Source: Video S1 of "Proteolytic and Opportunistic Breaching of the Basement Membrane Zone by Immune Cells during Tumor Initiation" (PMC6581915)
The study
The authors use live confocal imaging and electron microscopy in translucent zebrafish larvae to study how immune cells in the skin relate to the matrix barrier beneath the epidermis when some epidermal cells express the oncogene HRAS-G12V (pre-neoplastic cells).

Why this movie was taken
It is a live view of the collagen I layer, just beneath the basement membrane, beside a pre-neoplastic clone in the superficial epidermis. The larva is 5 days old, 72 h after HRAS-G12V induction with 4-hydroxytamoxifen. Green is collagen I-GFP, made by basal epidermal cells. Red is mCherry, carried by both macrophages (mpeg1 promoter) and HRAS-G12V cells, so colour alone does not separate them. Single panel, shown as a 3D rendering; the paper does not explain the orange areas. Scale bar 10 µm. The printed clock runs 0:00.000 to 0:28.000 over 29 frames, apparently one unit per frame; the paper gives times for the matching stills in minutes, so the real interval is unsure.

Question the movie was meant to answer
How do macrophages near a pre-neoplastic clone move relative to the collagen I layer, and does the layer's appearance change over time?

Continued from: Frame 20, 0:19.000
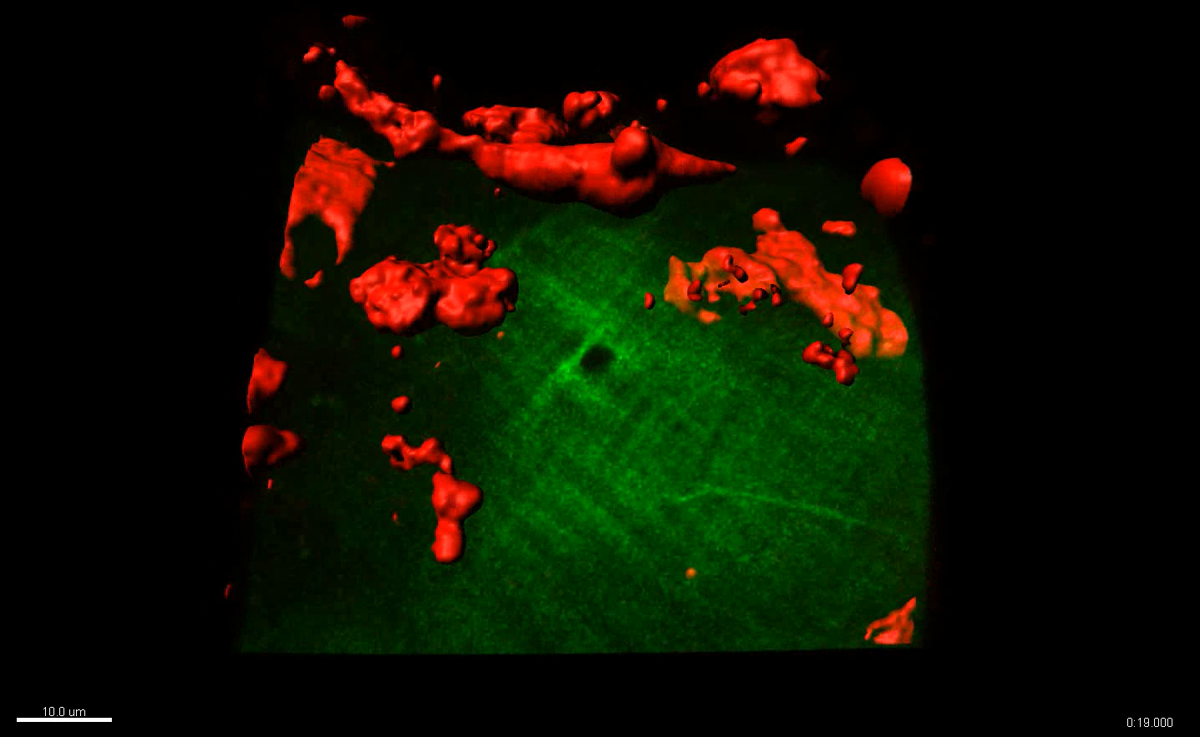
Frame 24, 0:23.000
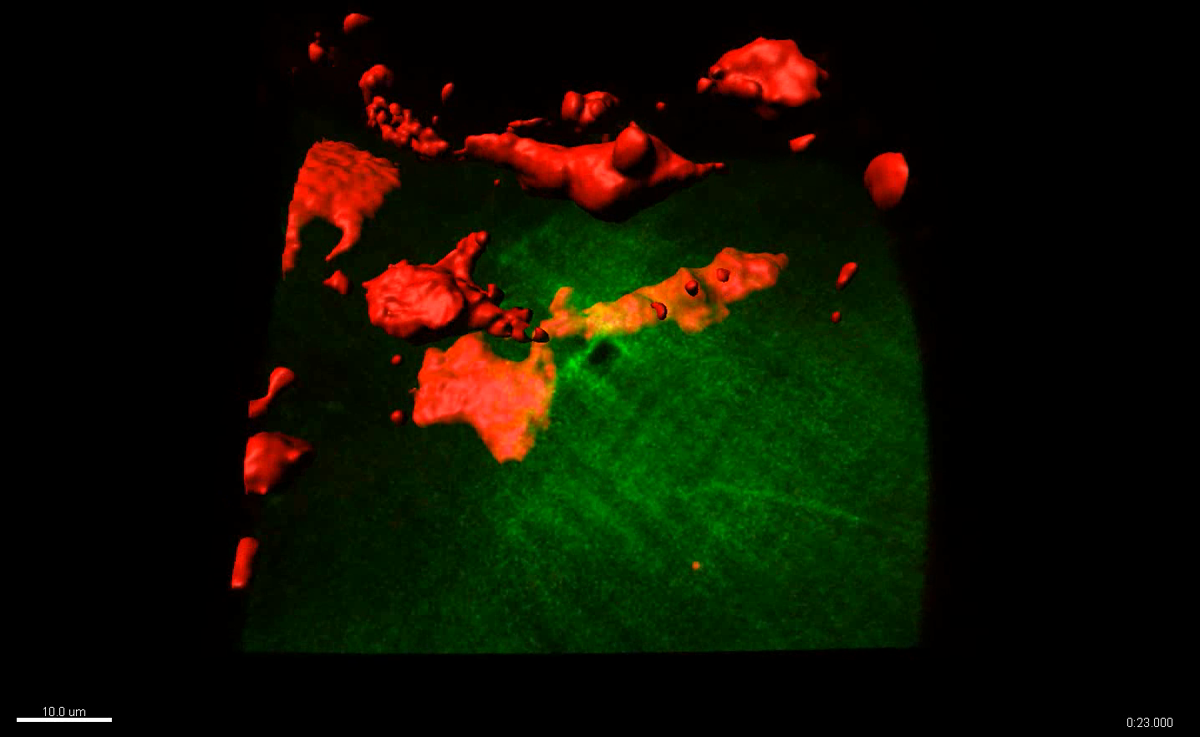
The cell beneath the mat, probably a macrophage, probes toward the gap and then passes it without going through. Its blended-signal arm reaches within about 1 to 2 µm of the rim, retracts to roughly 6 or 7 µm within one clock unit, then extends along the rim to a tip some 7 µm beyond it. By the current frame its trailing end has drawn in behind. This favours patrolling along the underside, with the opening available but not compelling entry.

A second blended-signal patch, about 15 µm across, appears beyond the gap within one unit, nearly joined to the first by a narrow neck. It could be the same cell's front flooding forward, or another cell arriving. The nearby bent-armed remnant vanished beforehand, but no opening links it to the patch.

The earlier crossing macrophage extends a beaded process over this meeting point, on the opposite face, so overlap does not prove contact. The gap stays dark and empty of mCherry but shrinks: its area holds near 5.5 to 6 µm² until the previous unit, then drops to about 4 µm² as cells spread on both sides of the opening below. The cells' pull or push on the fibres could narrow it, as could a tilt of the sheet; one frame does not show whether this will last.

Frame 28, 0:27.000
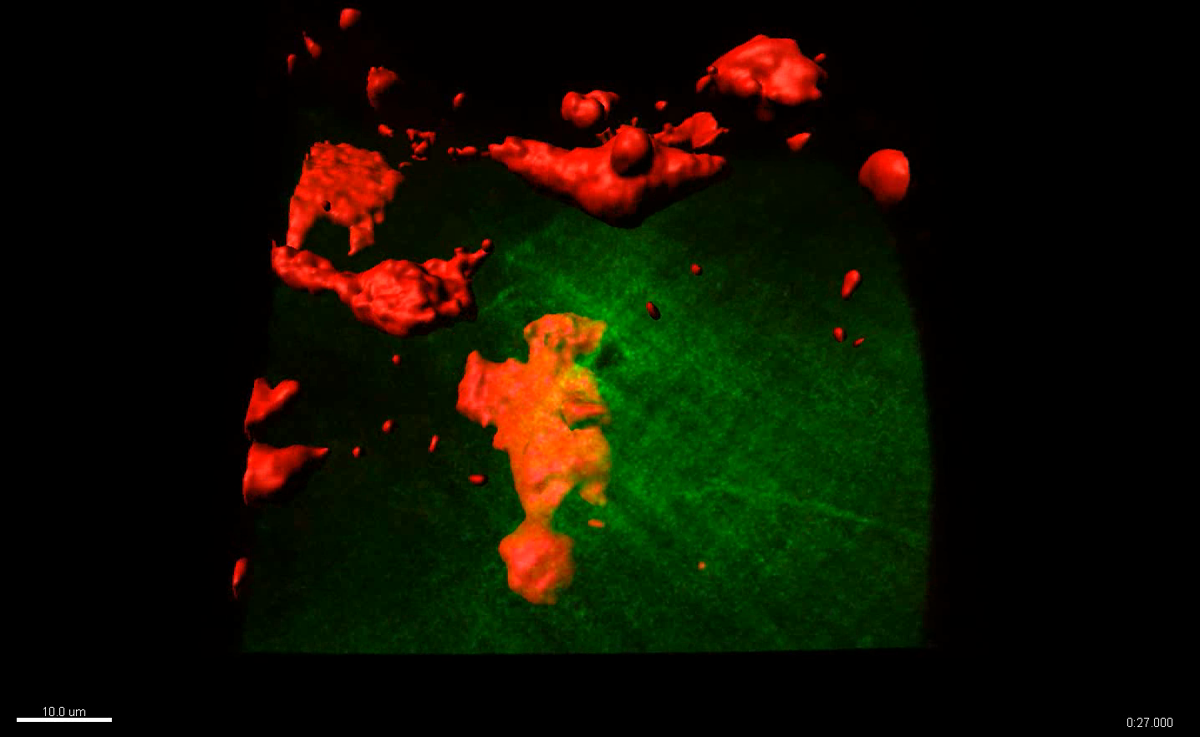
The macrophage beneath the mat moves past the opening along the underside, briefly filling it without crossing, and the gap narrows as it does so. The two blended-signal patches merge within one clock unit. As the arm that reached far beyond the gap shortens and disappears, the other end lengthens away from it, leaving a body about 30 µm long. This coordinated shift favours one cell moving its contents forward, probably by front protrusion and rear contraction, although two touching cells remain possible. Its rounded far lobe, tethered by a neck that thins to a break and then rejoins, may be an exploratory front.

Midway, nearly pure mCherry signal about 2 to 3 µm wide occupies the gap for two clock units, then vanishes. A protrusion may have probed the hole, or the cell may simply have been visible through it. Just before this, and again once uncovered, the gap is only about 2 µm² in area, and collagen-GFP inside it has risen from about a fifth to a third of the surrounding sheet. The weave nearby stays sharp, so lost focus does not explain it. Fibres drawn back over the hole, or a sheet tilted by the cell, are likelier than new collagen: wounds in this mat stay bare for up to three days (PMC6080847).

The earlier crossing macrophage retracts its process near the gap and extends an arm away on the opposite face.

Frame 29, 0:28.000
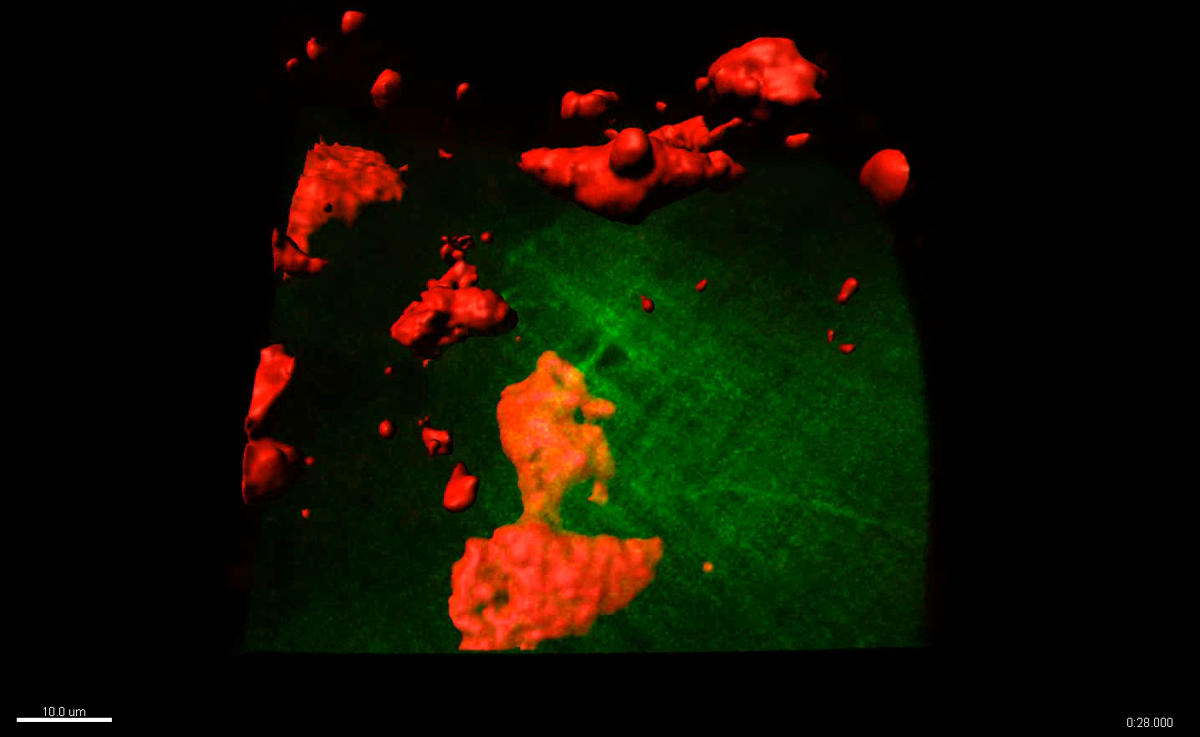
The macrophage beneath the mat swings its activity away from the opening. Its far lobe fans from about 8 µm to 22 µm wide within one clock unit, while the end nearest the gap draws back to roughly 2 µm from the rim and its side lobe disappears. This supports the lobe as an exploratory front, probably spread by branched actin. However, the main body shrinks too little to supply all the new area obviously, and the fan meets the edge of the imaged volume, so a second cell entering and touching it also fits.

On the opposite face, the macrophage that crossed earlier probably contracts, shortening from about 22 to 13 µm and leaving small pieces where its arm reached.

With no mCherry left in it, the gap does not reopen: it stays a small, soft-edged wedge of about 2 µm², and collagen-GFP inside it reaches about 40% of the surrounding sheet, against 16% at the start. The narrowing therefore outlasts the cell's contact by at least this one unit, but the hole is not fully closed and only two clear frames show this state. Over the movie, one likely crossing used a pre-existing hole and no new breach or widening appears; the opening ends partly filled.

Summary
Basal epidermal cells secrete a thin collagen I mat that separates the epidermis from deeper tissue, and motile mCherry cells, probably macrophages, work on both faces of it. At 0:00 the mat already has one 3 to 4 µm gap, with a flattened cell seen through the collagen beside it. That cell probes toward the rim, and by 0:04 to 0:05 it most likely squeezes through, as its blended signal gives way to pure mCherry over the gap. It elongates at 0:07, uncovers the gap and returns by 0:09, then patrols nearby on the viewer's side without visibly re-entering. The gap keeps its area after the crossing but its oval is tilted, and it narrows briefly around 0:11 before rounding up by 0:15. From about 0:17 another body, probably a second macrophage, spreads beneath the mat. It reaches the rim by 0:22, fills the gap at 0:25 to 0:26 and moves past without crossing. From 0:23 the gap shrinks from about 6 to 2 µm² and partly fills with collagen signal, and it is still like this at 0:28. Actin protrusion and actomyosin contraction probably drive the cells, though neither was imaged.

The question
Partly. Macrophage-like cells move along both faces of the collagen layer, and one probably crosses it through an existing gap (0:03 to 0:05). The tail leading to the gap supports one cell changing sides, although one cell retracting while another arrives is not fully excluded. A cell below later passes the opening without crossing (0:19 to 0:28), so the gap permits passage without compelling it. The layer does change, but locally: no new breach or widening appears, the rim is reshaped after the crossing (0:08), and the gap becomes smaller and less empty at the end (0:23 to 0:28). The rest of the weave keeps its pattern and dims gradually, which may only be bleaching. The movie cannot show what made the gap, which direction is toward the epidermis, or whether the clone directs this traffic, because the label is shared and no control is shown.

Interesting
1. The gap lies beside brighter collagen from the start, and after the crossing a sharp strand hugs one rim (0:08 onward). Fibres may have been pushed aside and bundled rather than digested, leaving a reinforced edge. The association is clear, the cause a guess. Second-harmonic imaging or electron microscopy, MMP inhibition and laser cutting of strands would test it.

2. The crossing cell is several times wider than the gap, yet the gap's area is the same before and after (about 7 µm²). The cell, and probably its nucleus, may deform while the matrix recoils elastically. I am fairly confident the gap was not lastingly widened, but unsure about the nucleus. A macrophage nuclear reporter with faster imaging, and myosin inhibition, would test this.

3. The gap narrows to about a third of its area while the second cell passes beneath, and collagen-GFP inside it rises from 16 to about 40% of the surrounding sheet. Cells may pull fibres back over the hole, so that openings narrow as well as let cells pass; the sheet could also have tilted. New collagen is unlikely, since wounds in this mat stay bare for up to three days (PMC6080847). I am confident of the change, not of its cause or permanence. Longer imaging, depth sections through the hole and macrophage depletion would test it.

